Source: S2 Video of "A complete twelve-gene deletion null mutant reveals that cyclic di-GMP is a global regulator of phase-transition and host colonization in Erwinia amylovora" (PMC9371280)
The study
The authors deleted all 12 genes encoding proteins with GGDEF and/or EAL domains (the enzymes that make or break down the second messenger cyclic-di-GMP, plus related degenerate proteins) in strain Ea1189, giving Ea1189Δ12. They test what this signalling system does in surface attachment, biofilm formation and virulence.

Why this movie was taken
It follows the first contact of Ea1189Δ12 cells with a surface; a companion movie shows wild-type Ea1189. Cells carry a GFP plasmid (pMP2444; green = bacteria). A suspension at OD600 0.5 was put into a glass-bottom flow chamber (Ibidi µ-Slide) and the base of the chamber was imaged repeatedly, starting immediately. The caption and methods say confocal microscopy; the results text says TIRF. Single panel, 248 frames; the printed clock runs from 0 to about 42 min 57 s, so about 10.4 s per frame on average. No scale is given.

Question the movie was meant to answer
How do Ea1189Δ12 cells interact with the chamber base over time after being introduced?

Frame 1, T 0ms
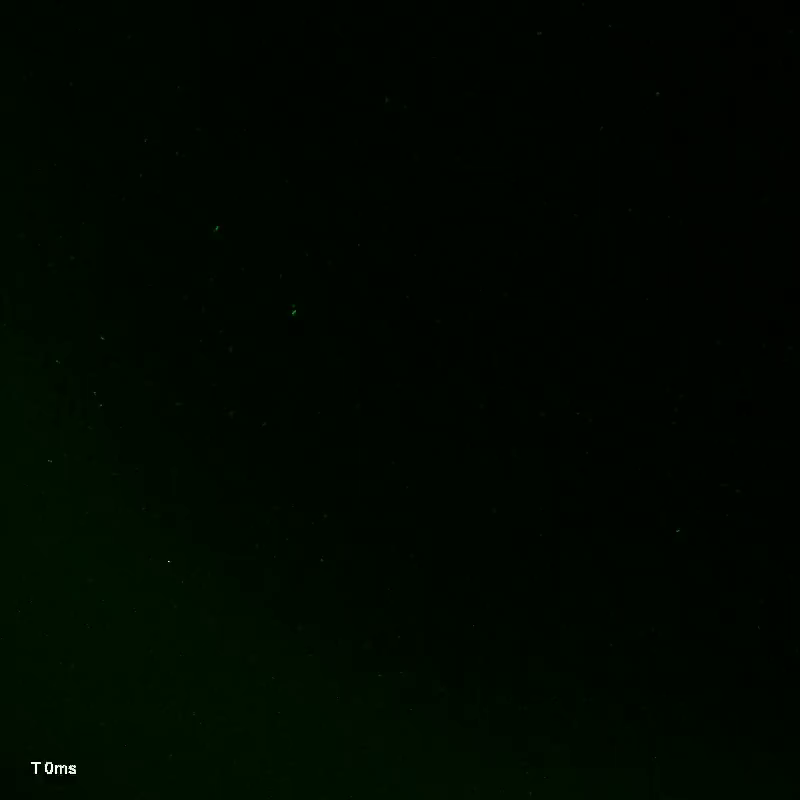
Erwinia amylovora is a rod-shaped, flagellated plant pathogen that must switch from swimming to holding on, for instance when it builds biofilm in the xylem of apple and pear. In many bacteria cyclic-di-GMP governs this switch: GGDEF diguanylate cyclases make it, EAL phosphodiesterases degrade it, and its receptors generally favour adhesins, fimbriae and exopolysaccharides such as cellulose over flagellar motility. Ea1189Δ12 lacks all 12 of these proteins, so it should have little or no cyclic-di-GMP and has also lost the degenerate members, which may have functions of their own. The simple expectation is poor attachment; the experiment tests whether these cells can settle and stay on bare glass without the system.

At time zero the chamber base is almost uncolonised. GFP-labelled cells appear only as scattered points, mostly dim and single, with a few brighter ones that probably lie closer to the glass. Cells in a fresh suspension are still mostly in the liquid above, and must swim, diffuse or sink to reach the surface. One frame cannot separate an attached cell from one passing by; persistence at the same spot will. The diffuse haze on one side may come from suspended cells or uneven illumination, so I would not read it as attachment.

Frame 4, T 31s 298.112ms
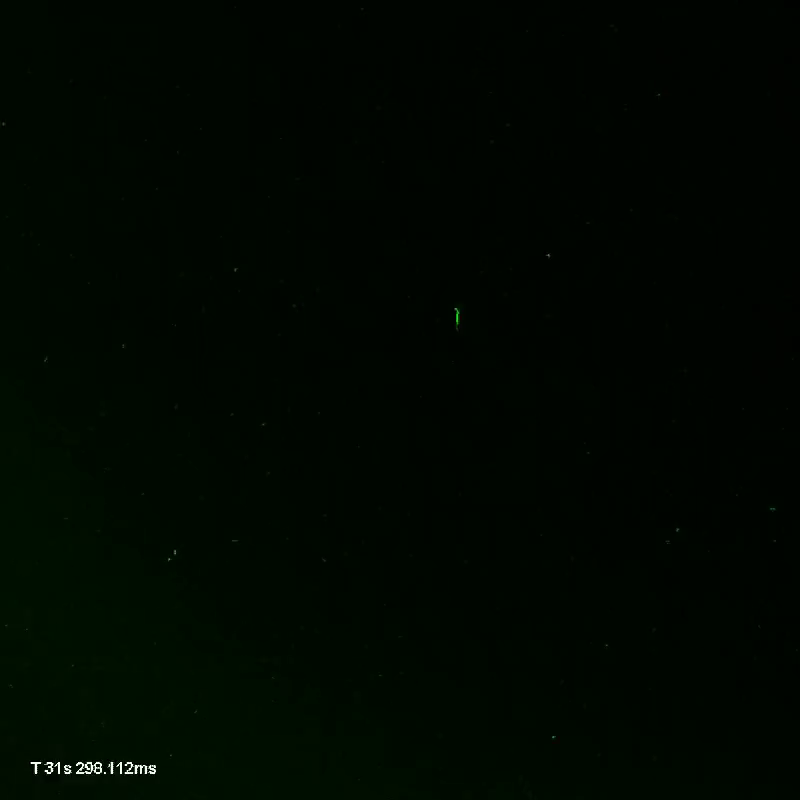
Within half a minute, Ea1189Δ12 cells split into two roughly equal groups, those that stay and those that only visit. Of about 45 cells visible at time zero, about half are still in place at 31 s, so cells can be held at the base without the GGDEF/EAL proteins. Thirty seconds of residence fits weak, reversible contact, probably through surface charge, flagella or pre-made appendages; it does not show firm adhesion. One resident gains a close neighbour by about 21 s, which shifts slightly by 31 s, as a loosely held or hovering cell would.

The other cells change places between frames, and net coverage has not clearly risen. The long bright streak appears only now and is probably a cell moving during acquisition, though a filament or short chain is possible. At 10 s sampling, swimming and drift look alike. Most of the brightest initial cells have already left, so brightness was a poor guide to attachment.

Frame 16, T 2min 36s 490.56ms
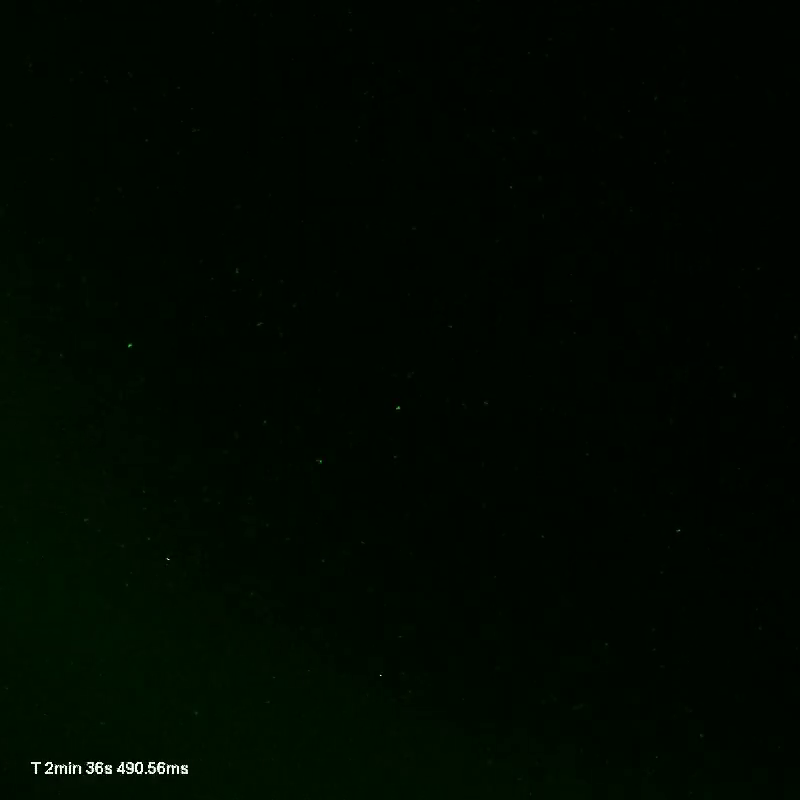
Ea1189Δ12 is gaining longer-lived residents, and arrival already outpaces loss, although the base is still sparse. About half as many cells again lie at the base as at time zero. Of the close pair, one cell has now held its place since the start while its neighbour was gone by 52 s, so the neighbour was only visiting. A bright cell settles by 52 s and another, near the centre, by 1 min 3 s, and both remain; a third stays about 20 s and then leaves. The bright streak was also gone by 52 s, consistent with a passing cell.

The resident established by 52 s shifts slightly and changes apparent orientation without leaving. That would fit a rod held at one end by a flagellum, fimbria or pole, though the cell is too small here to resolve its anchor. Residence of one to two minutes shows that some cells can hold on without the GGDEF/EAL proteins, probably using structures already on their surface. It does not show that they have committed to irreversible attachment.

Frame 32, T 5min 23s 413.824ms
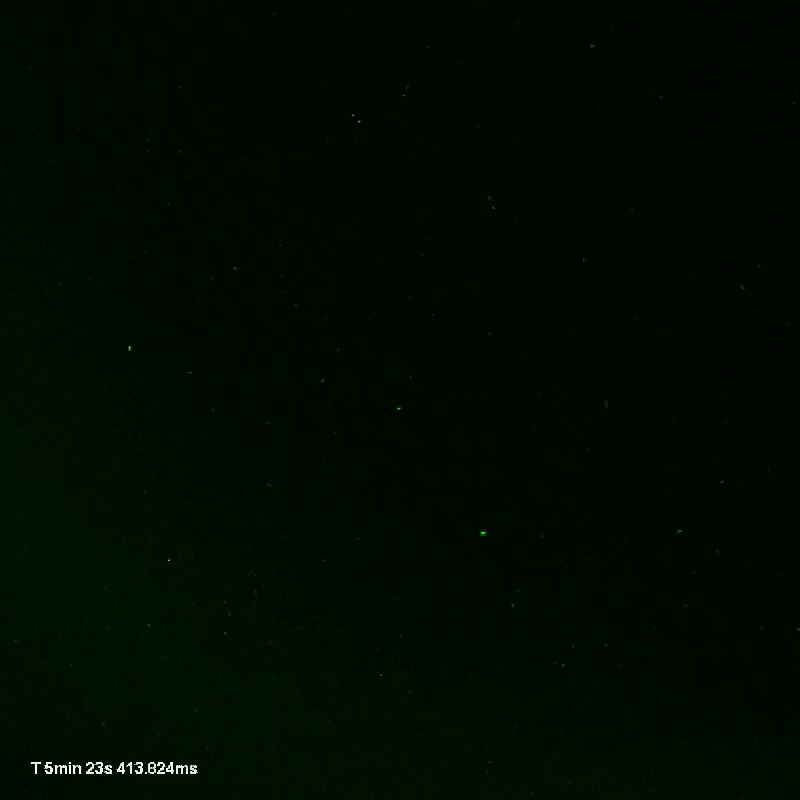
Ea1189Δ12 is building a set of stable residents one cell at a time, while most contacts still end in departure. The cells visible at the base have roughly doubled since time zero, and about half of those present then are still in place, so early holds last and new ones add to them. At least five cells present at 2 min 36 s keep their places throughout, as do several dimmer ones. One bright cell leaves by 3 min 8 s; another arrives by then and stays, while a visitor seen at 3 min 29 s is gone by 4 min.

Some residents change apparent orientation without leaving: one turns from oblique to upright in the image plane. A rod tethered at one end or by a flexible appendage would do this, whereas a cell bonded along its whole side should not. This strengthens the tether idea but does not identify the anchor.

The brightest object, new at 5 min 23 s, may be two touching cells or one unusually bright cell, and its attachment is untested. The stable residents' persistence suggests that cells differ in surface structures or contact geometry, though local patches of glass could also matter.

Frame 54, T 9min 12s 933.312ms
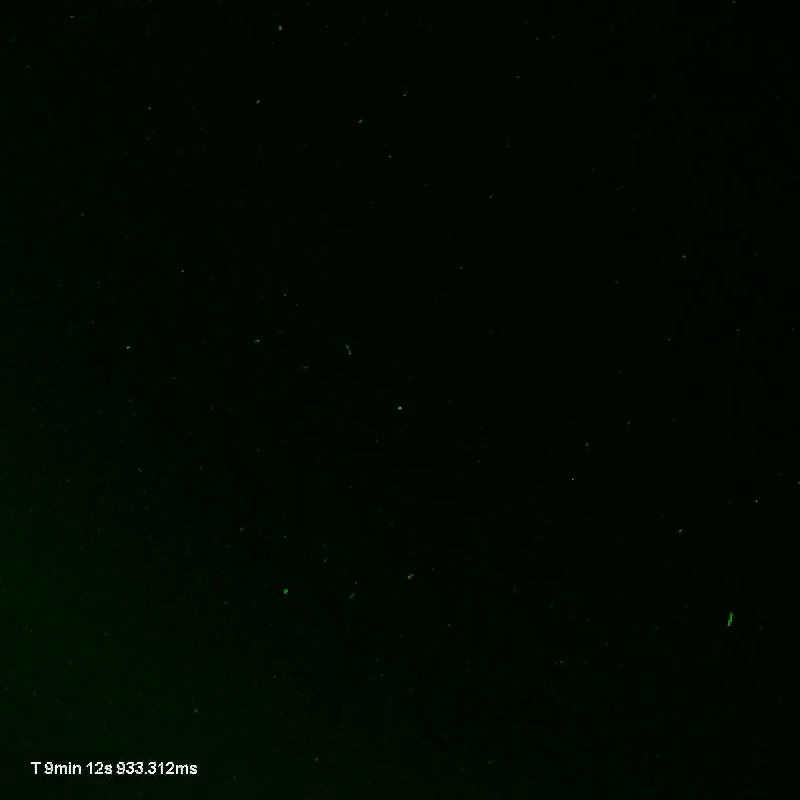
Ea1189Δ12 continues to exchange cells at the base and now gains few, and even a long residence can end in release. The surviving member of the early close pair, in place since time zero, leaves between 8 min 42 s and 8 min 52 s, so more than eight minutes of contact need not mean permanent attachment. The brightest object at 5 min 23 s had left by 6 min 5 s, and another cell stayed about a minute before leaving.

Several other residents persist through the interval. One, upright at the start, has reoriented without leaving. A cell that arrived by 6 min 5 s also swivels repeatedly around nearly the same place for three minutes, which strengthens the case for a flexible or one-ended hold, probably by a flagellum or fimbria. A second pivoting cell arrives beside it at 8 min 31 s and remains.

The elongated bright object is new and may be a moving cell, a filament or two joined cells. The sparse coverage reflects frequent release as well as limited recruitment; this movie alone cannot assign it to the lost GGDEF/EAL proteins.

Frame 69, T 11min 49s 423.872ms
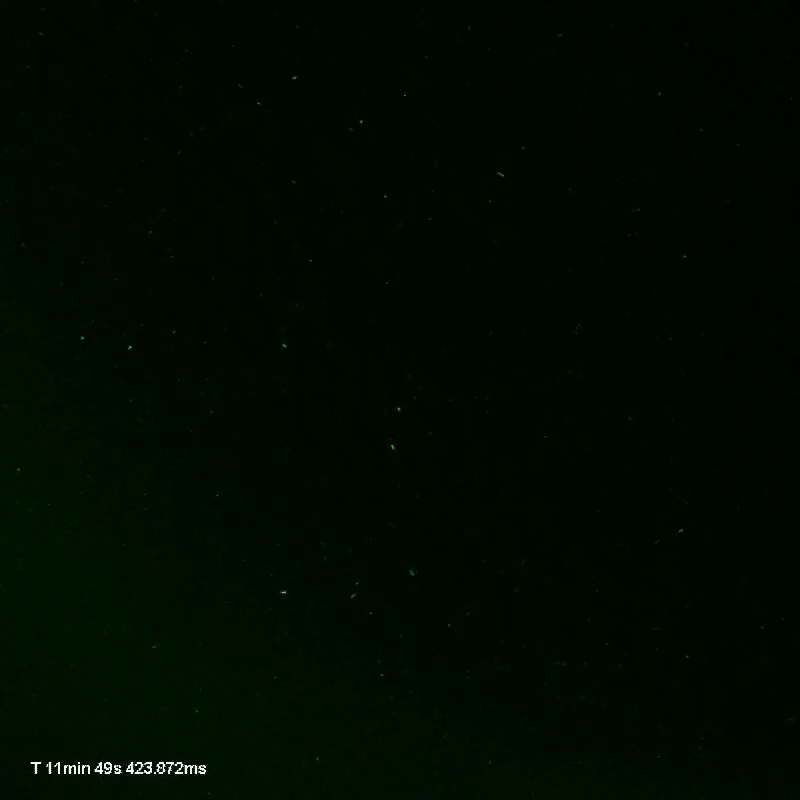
Ea1189Δ12 keeps the same kind of balance: a handful of held cells persists while visitors come and go, so the base remains sparse at nearly 12 minutes. At least six residents keep their places throughout. The elongated object of 9 min 13 s is gone by 9 min 44 s, and similar bright objects at 10 min 26 s and 10 min 57 s also vanish by the next views, which supports passing cells rather than attached filaments.

The pivoting cell that arrived at 8 min 31 s keeps swivelling about nearly the same spot until 10 min 57 s, then looks brighter and similarly oriented at 11 min 29 s and 11 min 49 s. It may have come to lie closer to the glass, with more of its side in contact, but two views could catch a pause in its swivelling. Holding one orientation for longer would favour firmer contact. Its swivelling neighbour, in place since about 6 min, also stays. Cells near another resident appear at shifted positions and are missing at 11 min 29 s, so they look like separate visits or a loosely held cell, with no sign that residents seed clusters.

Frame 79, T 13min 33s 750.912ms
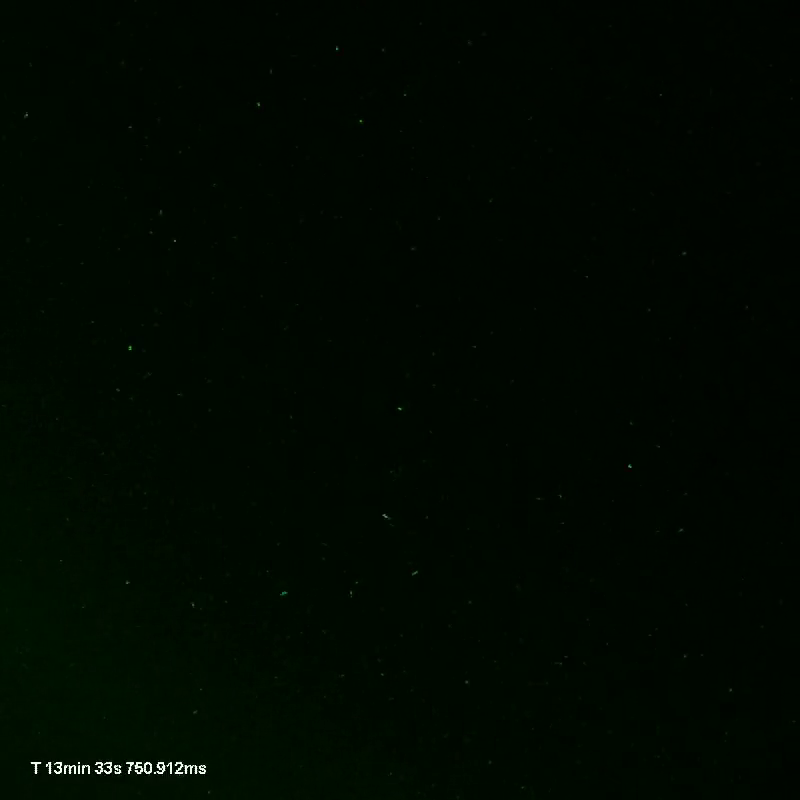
Ea1189Δ12 still shows long-held contacts beside rapid loss, with no clear gain in coverage by 13 min 34 s. The swivelling resident did not settle into a fixed orientation: it tilts by 12 min 10 s, lies almost level again at 12 min 20 s, then tilts one way and the other before levelling by 13 min 34 s. The steadier orientation in my last note was therefore a pause or chance sampling, not evidence of firmer contact. Two neighbouring residents also reorient in place, so mobile anchoring is not unique to one cell. Brownian motion or a turning flagellum stuck to the glass could drive this; 10 s sampling cannot tell them apart.

Several other residents stay throughout, but one leaves after 13 min 2 s, and three bright cells present at 11 min 49 s are gone by 12 min 10 s. Two bright newcomers at 13 min 34 s remain untested. The pattern fits reversible holding without visible progression to firm adhesion.

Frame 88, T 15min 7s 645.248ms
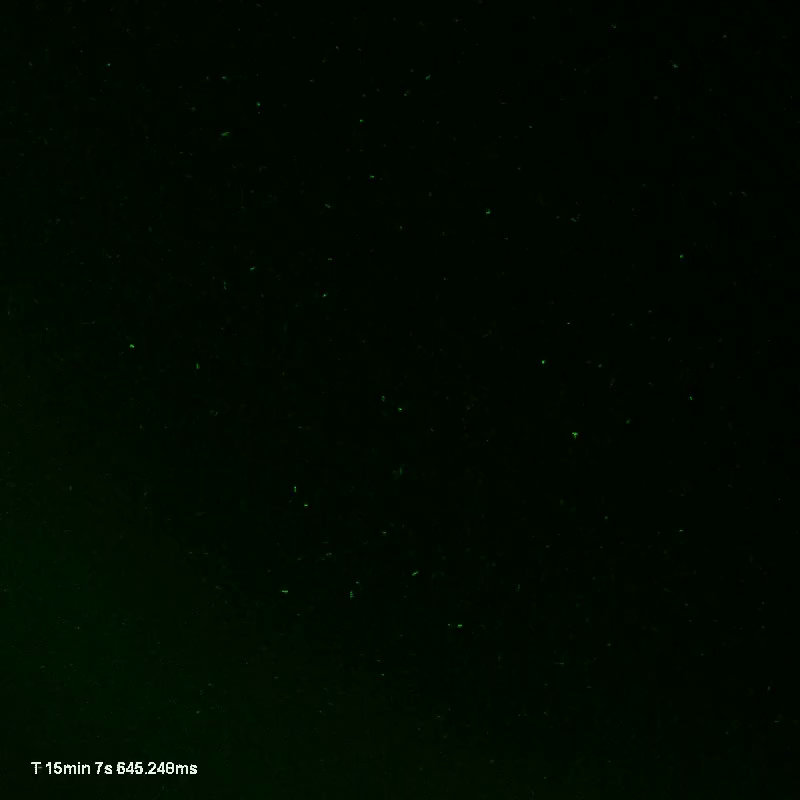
Ea1189Δ12 keeps a small population of held cells while most arrivals remain transient. Many of the bright cells at 15 min 8 s, including a pair beyond the swivelling resident, were not in those positions 10 s earlier, yet the number of bright cells is no higher than in the preceding views. New visitors therefore replace departing ones, and this is not a burst of arrivals. Dim cells look more numerous in this one view, but video compression reveals them better here.

The two brightest newcomers near the centre and to its right at 13 min 34 s were gone by 13 min 55 s. An elongated object at 14 min 15 s was gone by 14 min 36 s, again consistent with a passing cell. One newcomer seen at 14 min 36 s appears to remain, slightly shifted, at 15 min 8 s.

The swivelling resident turns upright, oblique, upright again, then level, and its neighbour of about 6 min also tilts without leaving. The first has held for about six and a half minutes and the neighbour for about nine, so prolonged residence has not made these holds rigid. A longer rod beyond the neighbour behaves differently: in place since about 8 min 42 s, it now keeps nearly the same angle from view to view. Pivoting is therefore not universal, and this cell probably holds along its side or at more than one point.

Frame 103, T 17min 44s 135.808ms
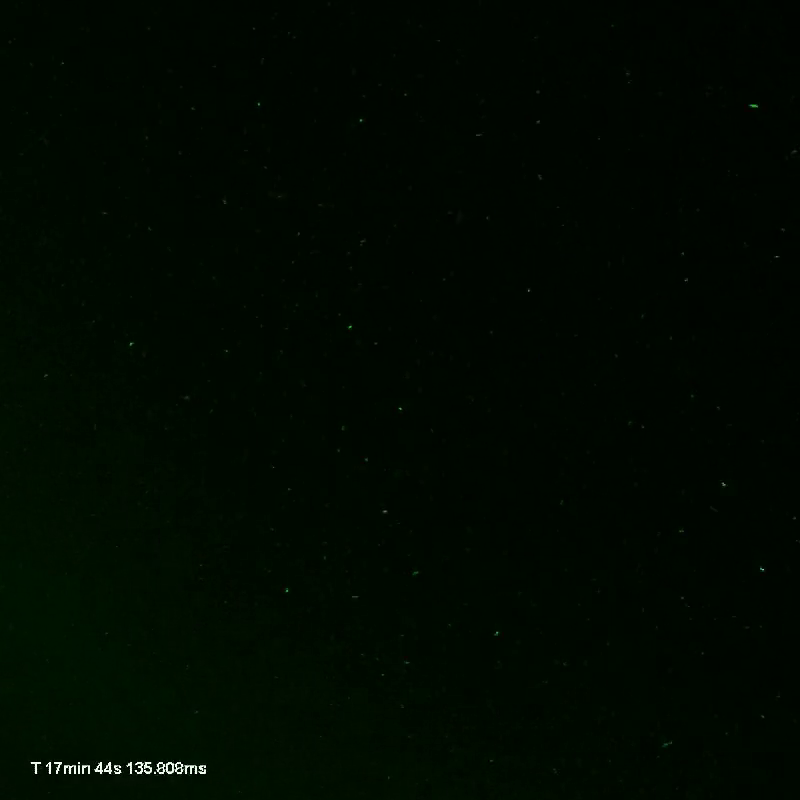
Ea1189Δ12 did not turn the bright visitors of 15 min 8 s into lasting attachment. The bright pair beyond the swivelling resident was gone by 15 min 39 s, as were most of the other bright newcomers, so they were visitors or cells passing near the glass. Coverage has not risen since, and some contacts are lost within tens of seconds.

A small resident group persists, including the cell near the centre. The swivelling resident looks compact for several views, then oblique at 16 min 52 s, level at 17 min 23 s and compact again now. A rod seen nearly end-on would look this short, so it may be tipping out of the surface plane on a one-ended hold; focus could contribute. This hold has lasted about nine minutes. Its neighbour also turns from upright to level without leaving, after nearly 12 minutes in place.

One newcomer near the centre has stayed, with small shifts, since 16 min 52 s. Recruitment therefore continues, but too slowly to outpace release.

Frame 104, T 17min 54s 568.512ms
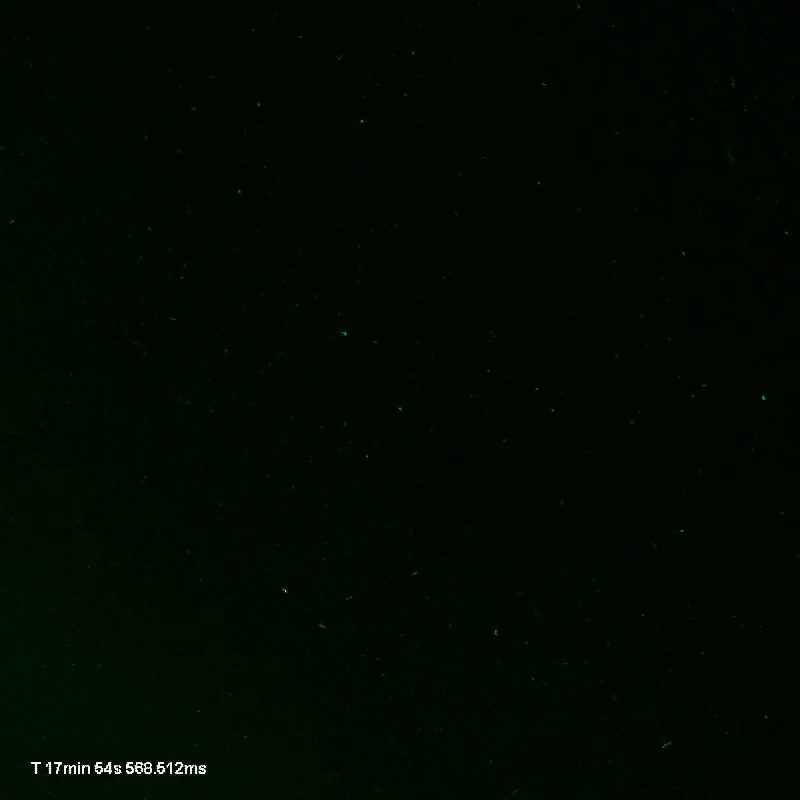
Ea1189Δ12 loses one of its oldest and brightest residents in this single 10 s step. The cell toward the left, which settled by 52 s and kept reorienting in place for almost 17 minutes, is gone at 17 min 54 s. A faint elongated streak lies beside the vacated spot and may be the cell moving off. Seventeen minutes of contact therefore did not make the hold permanent.

About half of the visible cells keep their places, including the one near the centre. The brightest turn over more: several seen at 17 min 44 s are gone, among them the elongated one near the edge of the field, and a few new bright ones appear at spots that were empty. Loss this fast fits cells swimming or diffusing past the glass, or held too weakly to outlast one sampling interval.

Among the remaining residents, one turns upright in place and another brightens and tilts while barely shifting, as rods pivoting on a small anchor would; a change in height above the glass could also explain the brightening. A bright cell above the centre reappears displaced by about a cell length, so it is either loosely held or has been replaced by another visitor.

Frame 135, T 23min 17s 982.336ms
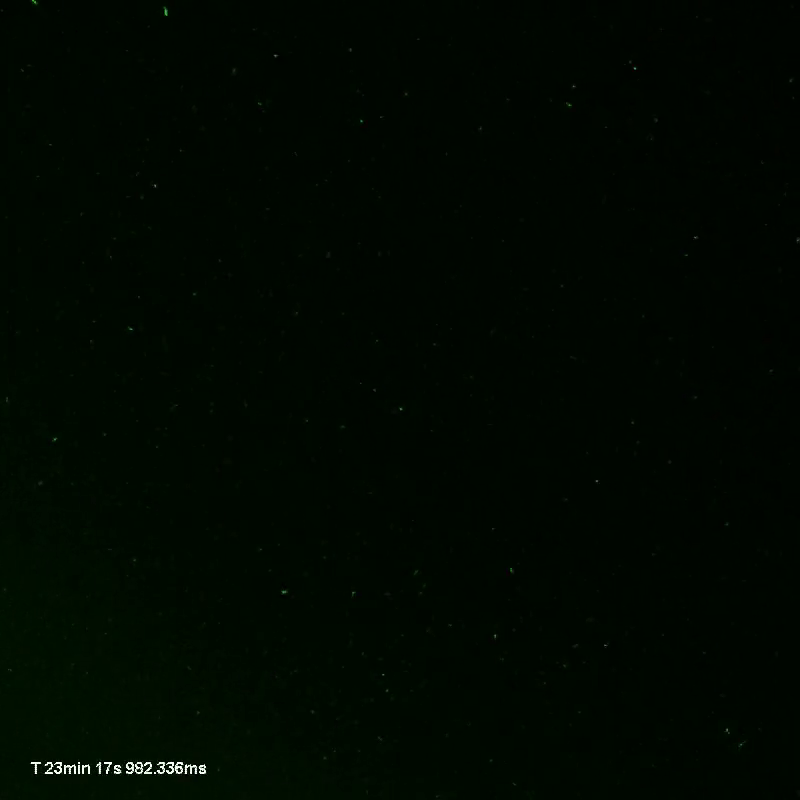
Ea1189Δ12 both loses and recruits long-term residents, so the base stays sparse at 23 min. A cell to the right, in place since time zero, leaves between 18 min 15 s and 18 min 26 s after more than 18 minutes. At about that moment two newcomers settle: an elongated bright object at the field's edge, and a smaller cell left of centre, a few cell lengths from the spot vacated at 17 min 54 s. Both have now held for almost five minutes. My earlier reading of elongated bright objects as passing cells therefore cannot cover them all. This one could be a filament or an undivided pair, though others seen at 18 min 47 s and 20 min 31 s are gone by the next views, about a minute later.

Holding now takes two visible forms. The swivelling resident, its spot occupied in every frame for nearly 15 minutes, still takes a new angle almost every 10 s, and its neighbour also turns freely. The two newcomers mostly keep their angles, as cells held along the side or at several points would, although the elongated one tilts briefly and returns. One nearby cell is gone by 18 min 47 s while another stays, so sharing a patch of glass does not guarantee retention.

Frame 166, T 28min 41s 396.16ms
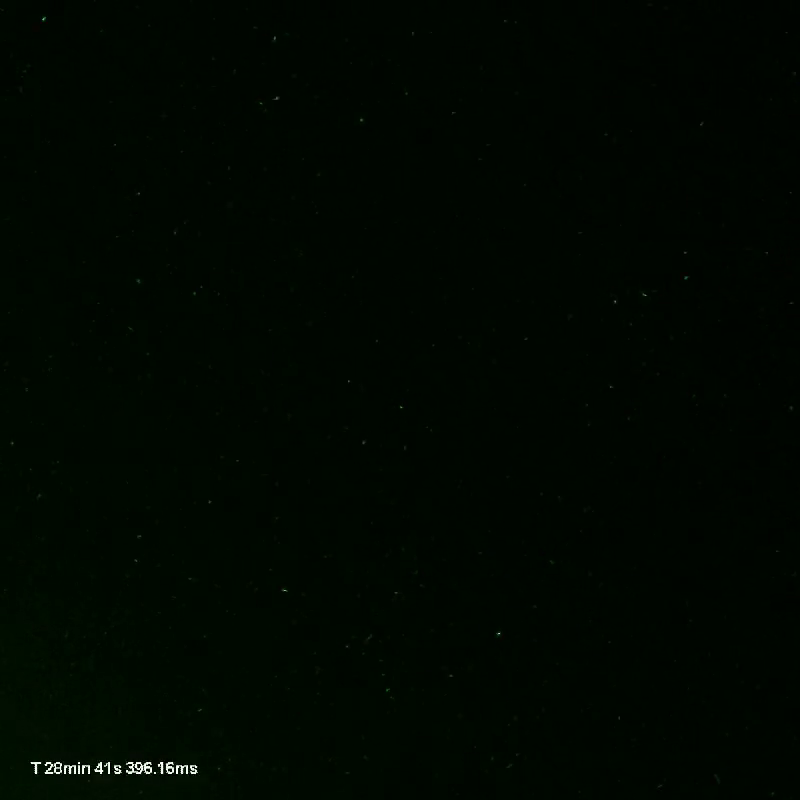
Ea1189Δ12 still trades residents for visitors at nearly 29 min, and even its longest holds can end. The pivoting neighbour, in place since about 6 min, is gone by 24 min 21 s after more than 18 minutes. The elongated object at the field's edge swings to an oblique angle just after 23 min 18 s, keeps that new angle, and leaves by 26 min 47 s, ending a hold of about eight minutes. Another bright cell at the left leaves between 24 min 10 s and 25 min 2 s. The smaller newcomer left of centre remains, dimmer and at much the same angle, and several residents, including the central one, keep their places.

The swivelling resident goes from level to compact, upright, oblique and level again, having held for about 20 minutes while still free to pivot. Another resident turns from upright to level without leaving. Free-pivoting and fixed-angle cells are both held and both released, so length of stay does not depend simply on how rigid the contact is. Anchors probably differ in number and detachment rate from cell to cell. Coverage shows no clear gain in this interval, and no clusters form.

